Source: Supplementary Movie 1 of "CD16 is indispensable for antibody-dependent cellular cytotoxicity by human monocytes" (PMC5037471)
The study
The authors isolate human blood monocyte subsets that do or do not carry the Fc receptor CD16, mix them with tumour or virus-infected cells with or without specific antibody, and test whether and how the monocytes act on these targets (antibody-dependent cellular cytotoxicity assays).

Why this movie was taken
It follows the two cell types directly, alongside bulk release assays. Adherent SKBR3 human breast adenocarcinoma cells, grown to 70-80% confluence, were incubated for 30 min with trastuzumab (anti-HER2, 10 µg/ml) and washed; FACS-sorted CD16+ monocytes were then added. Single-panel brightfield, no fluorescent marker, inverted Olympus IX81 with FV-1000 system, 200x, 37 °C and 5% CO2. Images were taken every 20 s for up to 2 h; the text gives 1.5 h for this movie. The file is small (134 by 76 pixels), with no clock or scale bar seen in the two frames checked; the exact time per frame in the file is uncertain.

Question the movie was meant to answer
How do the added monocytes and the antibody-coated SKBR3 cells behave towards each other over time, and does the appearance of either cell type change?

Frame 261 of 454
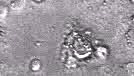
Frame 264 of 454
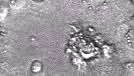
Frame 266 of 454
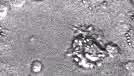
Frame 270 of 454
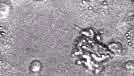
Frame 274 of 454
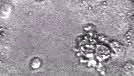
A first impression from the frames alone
The cell slips away after collapse and later takes back most of that slip. Seen: the mass shifts away from the vacated ground until about 274-283, then drifts back to near its position just after collapse, while the second round monocyte stays almost fixed. Late straight fibres run over the old footprint along the direction of return. Inference: remaining adhesions in the footprint may act as elastic or contractile anchors, and a cell able to re-tension them is probably not yet lysed. This points to sublethal detachment with attempted recovery as an alternative to death. Release of the strand to the neighbouring monocyte might also let it recoil.

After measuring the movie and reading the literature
Collapsed tumour cell creeps partway back
In the single movie, one antibody-coated breast cancer cell that collapsed under monocyte attack slid a few micrometres away and then moved more than half of that way back, toward ground crossed by thin straight fibres, but nothing in the movie shows whether it was recovering or dying.

No test in this material can show cause or fate: there is one cell, one movie, no viability label and no control. What follows is geometry plus inference.

The slip and partial return are real in that one cell. When the SKBR3 cell collapses (frame 261) its trailing margin lies at x = 61.7 px; it slips to 75.2 by frames 273-283 and is back at 67.3 by 441-454. The 8 px return (interval 7.9-8.3) is roughly 4.5 µm by the published scale bar. It recovers 59-74% of the slip, depending on the starting frame, but only about 18% of the vacated ground. Landmarks move 0-3 px and nearby cells on the left move the other way, so drift is a minor part.

Three parts of the first description, or of my own first reading, change. The monocyte is not fixed: it travels right with the collapsing cell and later moves further away, a strand stretching between them. Until about frame 340 the tumour cell is broadening on both sides with a still midpoint; bodily movement left starts around frame 341. And shrinkage is modest once the monocyte is excluded, with no re-spreading.

Fine fibres over the old footprint are genuine, rising from control level until about frame 321 to about threefold, strongest near the cell. Their late appearance counts against simple retraction fibres left at collapse; they may have tightened into view or be new protrusions.

Snap-back after the strand breaks is unlikely: it stands above control during the quick step at frames 411-426 and weakly to the end. Gradual loosening of the broad contact may well contribute, since it overlaps the return. A tug-of-war between footprint attachments and the monocyte fits best, at about 45%; no force was measured, and fibre signal also rises while the margin barely moves.

Cells losing adhesion can leave fibres and stay viable, and mitotic cells use fibres as a memory of their footprint, but apoptotic cells also contract over actin footprints. Recovery is open, dying rather more likely.

The paper calls this stage lytic death and, in the passages read, mentions neither the return nor the fibres. Its figure ends near frame 302 by eye, close to the furthest slip, leaving the later third of the movie unshown. This is one example of known elements in a new setting, and a modest caution about judging death by shape.

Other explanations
Fate and mechanism overlap, so these do not sum to 1. 
1. Fate: dying cell contracting over its footprint (about 55%). For: the paper calls it lytic death; dark knobbly body; no re-spreading. Against: no label; no sudden swelling or fading seen; little shrinkage after frame 381. 
2. Fate: sublethal detachment with attempted recovery (about 20%). For: body moves back; fibres and spikes increase late. Against: body does not re-spread, no lamella. 
3. Recoil on loosening of the monocyte contact (about 25% as a main contributor; about 5% as snap-back after breakage). For: bodily return from about 341 overlaps narrowing of the contact, which my first reading underrated. Against breakage: during the quick step the strand stands above control (20-37 against 8-11) and it is still weakly above control at 448-453 (22 against 13), so it may not have broken at all. 
4. Stage drift or focus for the whole effect (about 5%): landmarks move 0-3 px, some the other way. 
5. Fibres are new protrusions, not old retraction fibres (about 30%). For: absent at 274-321, strongest near the cell. Against: static, long, roughly within the old footprint; low resolution may hide early fibres. 
6. Ordinary cell motility or shape change, unrelated to fibres (about 15%): edges also move outward on the right before 340.

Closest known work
Nearest: PMC10165398 (passages opened): interphase HeLa cells losing adhesion round actively, leave retraction fibres, their adhesions slip, and they can re-spread on transfer. Same: de-adhesion, rounding, fibres. Differs: enzyme, not immune attack; no slip-and-return in the passages read. 
PMC7614879 (passages opened): retraction fibres as memory of the footprint guiding re-spreading after mitosis; same idea, true re-spreading. 
PMC12528690 (passages opened): apoptotic cells retract and leave an F-actin fibre footprint inside the old boundary, ROCK1-dependent; no return of the body in the passages read. 
PMC8410835 (passages opened): T-cell hits can be sublethal with recovery over about an hour; different effector and readout. 
PMC5037471: source. Searches for reversible detachment under immune attack gave no direct match in titles or openings. Left as new: one example of a few-micrometre partial return of an attacked cell.

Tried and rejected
Texture-energy masks merged the cell with neighbours and broke up at higher thresholds, so left-edge half-maximum was used. Template tracking of some patches failed with low correlation. Splice at 260-261: change outside the cell was within the usual range, so no evidence of a cut. Snap-back after strand breakage was rejected because the strand remains above control during and after the step. Withdrawn on re-check: that bodily return begins by frame 284-300, and that the cell shrinks strongly as it returns.

